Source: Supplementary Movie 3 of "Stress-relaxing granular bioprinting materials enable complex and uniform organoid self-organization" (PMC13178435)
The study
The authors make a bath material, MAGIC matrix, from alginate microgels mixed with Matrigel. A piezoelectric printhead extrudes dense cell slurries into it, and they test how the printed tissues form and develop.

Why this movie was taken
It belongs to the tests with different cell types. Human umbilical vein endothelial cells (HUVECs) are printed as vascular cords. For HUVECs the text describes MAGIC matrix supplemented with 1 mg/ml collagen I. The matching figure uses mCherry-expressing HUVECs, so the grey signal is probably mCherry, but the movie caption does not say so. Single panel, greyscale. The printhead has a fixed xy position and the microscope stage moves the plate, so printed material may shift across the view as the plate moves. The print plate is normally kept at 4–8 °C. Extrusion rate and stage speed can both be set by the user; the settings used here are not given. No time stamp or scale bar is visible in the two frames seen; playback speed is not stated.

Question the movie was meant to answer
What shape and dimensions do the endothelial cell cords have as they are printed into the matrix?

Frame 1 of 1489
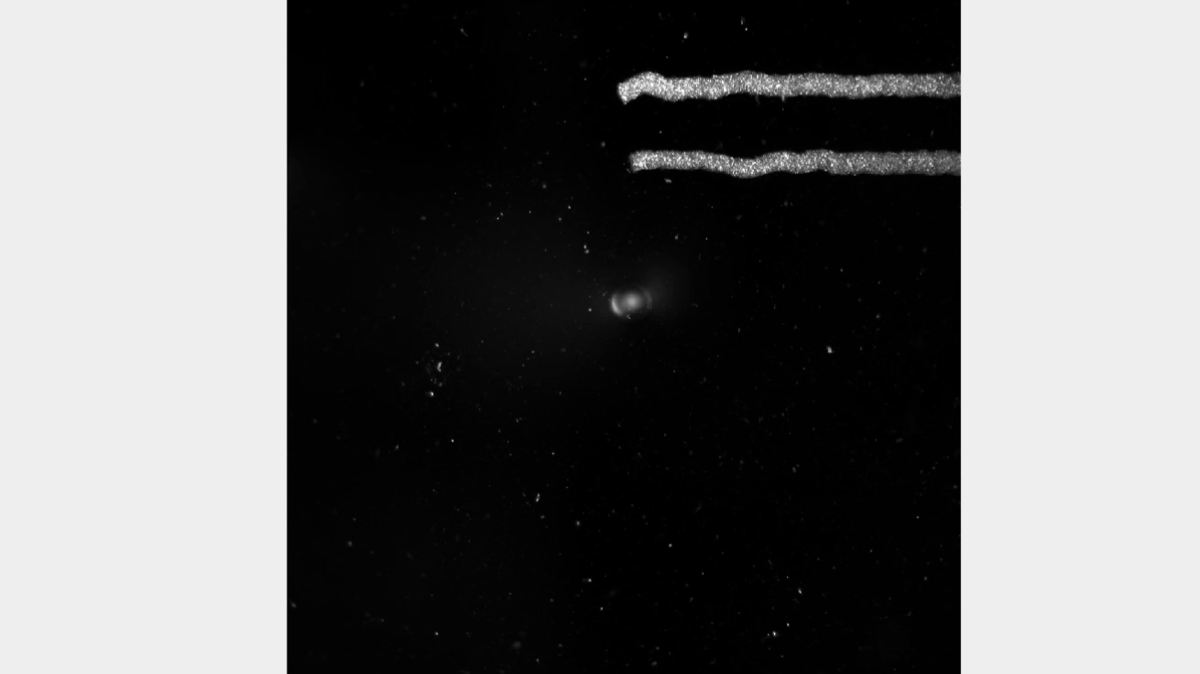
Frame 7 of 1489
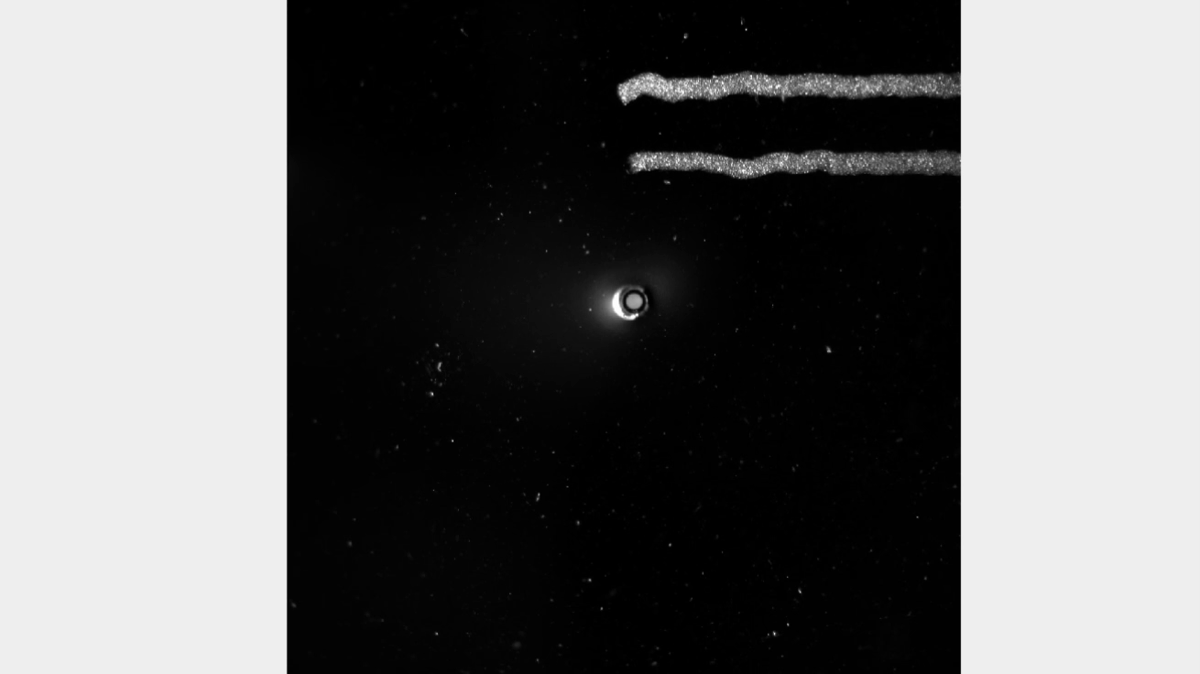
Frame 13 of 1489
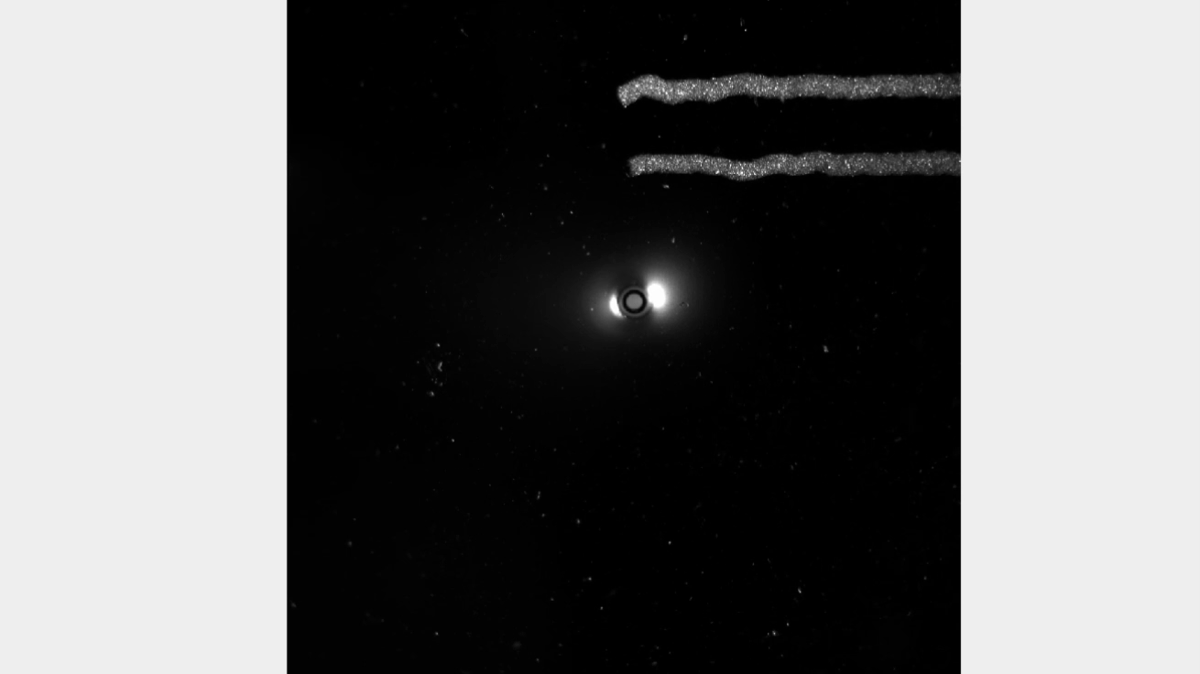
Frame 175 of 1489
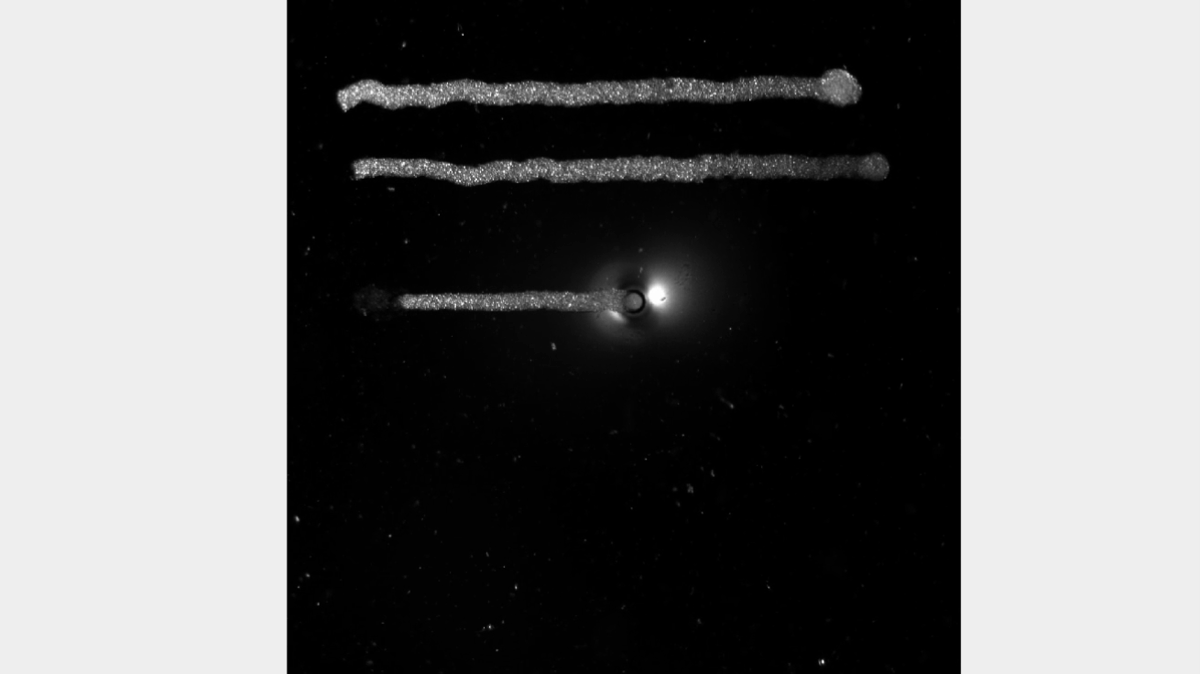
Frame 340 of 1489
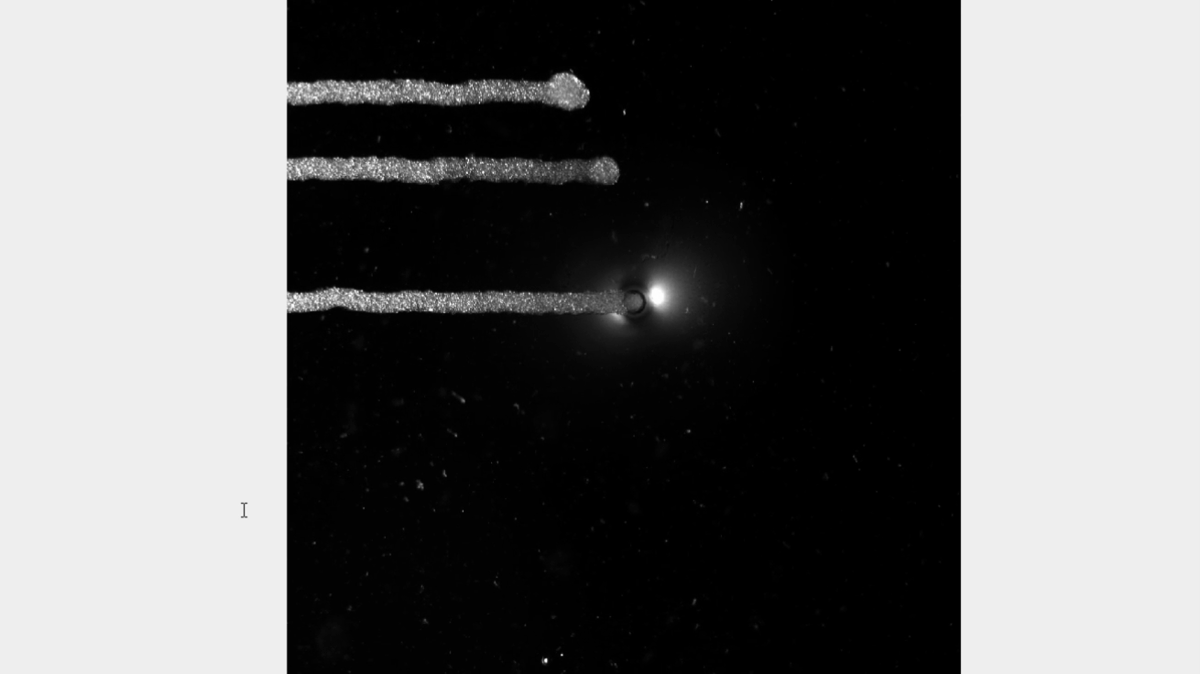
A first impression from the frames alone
Matrix moves inward when the nozzle arrives and outward when it leaves. Seen: as the tip reaches printing depth (frames 7-13), specks and cords shift toward it, and after withdrawal (433-478) they move away. Established: a rigid probe pushed into a nearly volume-conserving gel usually displaces material outward in its plane. Inference: the nozzle may drag microgels vertically so that material converges on it, a short retract move or fluid suction may precede printing, or the granular bath may compact. Cells printed earlier would then feel a pull, not a push, each time the nozzle enters.

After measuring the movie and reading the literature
Clinging nozzle pulls printed gel, then releases it
Each time a print nozzle left the soft gel, the gel and the cells already printed in it moved outward by tens of micrometres or less, after being drawn toward the nozzle while it was in place; the moment of the nozzle's arrival did not reliably cause the pull.

Cells printed into a soft gel are moved each time the nozzle lets go. At all 9 withdrawals I could score, in three movies of the same platform, matrix and printed tissue moved outward from the nozzle (main movie 2 of 2; Movie 4 1 of 1; Movie 2 6 of 6). In the main movie the first release moved points 7.8 px at 100-150 px distance and 1.0 px beyond 360 px, roughly 55 and 7 um at an inferred 7 um per pixel. Static pairs give 0.00-0.02 px, and the fall with distance rejects a zoom artefact for this fast phase. The later slow phase is flatter and may include focus change.

The first half of the finding is weaker. Inward motion at frames 10-13 is real, 3.2 px at 100-150 px, but it does not follow from arrival. In the next cycle the tip reaches focus with about 0.2 px of motion, and the pull comes later, with a bright patch appearing beside the nozzle. In Movie 2, six arrivals gave 2 inward, 2 outward and 2 near zero, although the step after arrival was negative in 6 of 6, mostly slightly. So 'a pull each time the nozzle enters' is not supported as timed.

A more regular event is an inward step shortly before release, in 3 of 3 withdrawals tested. Its order, inward, sideways step, outward, fits the paper's tail-breaking script. I infer that gel clings to the nozzle, is lifted, draws material below inward and recoils on detachment. The bath's low yield stress makes this easy. The cause itself is untested: there is no height log, side view, empty nozzle or other bath, and Movie 1 in pure Matrigel could not be tracked. Against the idea, the patch and the motion correlate weakly over all steps, the largest outward steps come after the patch has gone, and the force-like fit is only moderately better than simple alternatives. Back-pressure suction may contribute.

The text, Supplement and figures I read do not report it; Fig. 1e shows the entry-and-exit sequence but no shift can be judged by eye. Methods says detachment disturbs the printed bolus little. Reviews cover nozzle drag and bath disturbance and soft adhesion on retraction is known. What remains is a measured pull-and-recoil of neighbouring tissue: useful for print spacing, mechanically unsurprising.

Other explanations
1. Focus or magnification change, 0.05 for the fast phases: motion falls with distance. It remains possible for the slow 439-478 phase, which is nearly flat with distance.
2. Suction by back-pressure, then return, 0.15: the script applies back-pressure, and it could contribute to the pre-release inward step; 1/r2 fits 1-7 equally well (0.54). Against: poorer at withdrawal (0.37 against 0.72), and no nozzle remains to inject during the later outward motion.
3. Drag by a descending nozzle, 0.15: the quiet arrival in cycle 2 argues against it, but a late further descent at 1096-1111 is not excluded without a height log.
4. Granular compaction, under 0.05: motion reverses on release.
5. Tracking or plate shift, under 0.02 in the main movie and Movie 4 (static pairs near zero, translation fitted); higher for single Movie 2 events, where points are few and lie mostly on one side.

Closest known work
Nearest opened: PMC13178435 itself: same bath, lift-off and tail-breaking, but follows the ink tail, not the surrounding matrix. Left as new: a measured pull-then-recoil of neighbouring matrix and tissue.
PMC11216718 (opened in keyword passages): nozzle drag and bath disturbance in embedded printing. Same: moving nozzle disturbs bath and fibre. Differs: travel, not contact and release; no radial field found.
PMC12131275 (opened in keyword passages): needle deforming the bath and dragging through earlier material. Differs likewise.
PMC10917342 (opened in keyword passages): soft contacts adhere more strongly on retraction than approach. Same kind of adhesion physics; differs: dry model contacts, no bath or cells.
PMC13512198 (not opened, abstract opening only): filament deformation and positional deviation in Carbomer baths.

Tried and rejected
Global zoom-plus-shift fits gave a large apparent scale change (+0.021 over 430-478) with poor residuals. Fits across fast plate moves at 583-640 failed (residual about 10 px). Untranslated ring medians at 1036-1039 and 1432-1435 were contaminated by plate motion; onset values come from a check instead. In Movie 4 the nearest ring disagrees in sign with the outer rings during early print steps, not used. In main frames 388-391 near rings move outward (+0.5) while far rings move slightly inward, unexplained. First quiver run ran out of memory. A first automated Movie 2 and Movie 1 run returned nothing; Movie 2 was redone with a nozzle detector whose threshold was set on 12 frames judged by eye. That set covers only transitions with enough trackable points, so it is not all print cycles. My earlier statement that departures in Movie 2 were only qualitative is replaced by this count. Same-point reversibility over a full cycle was not measured because the plate travels.

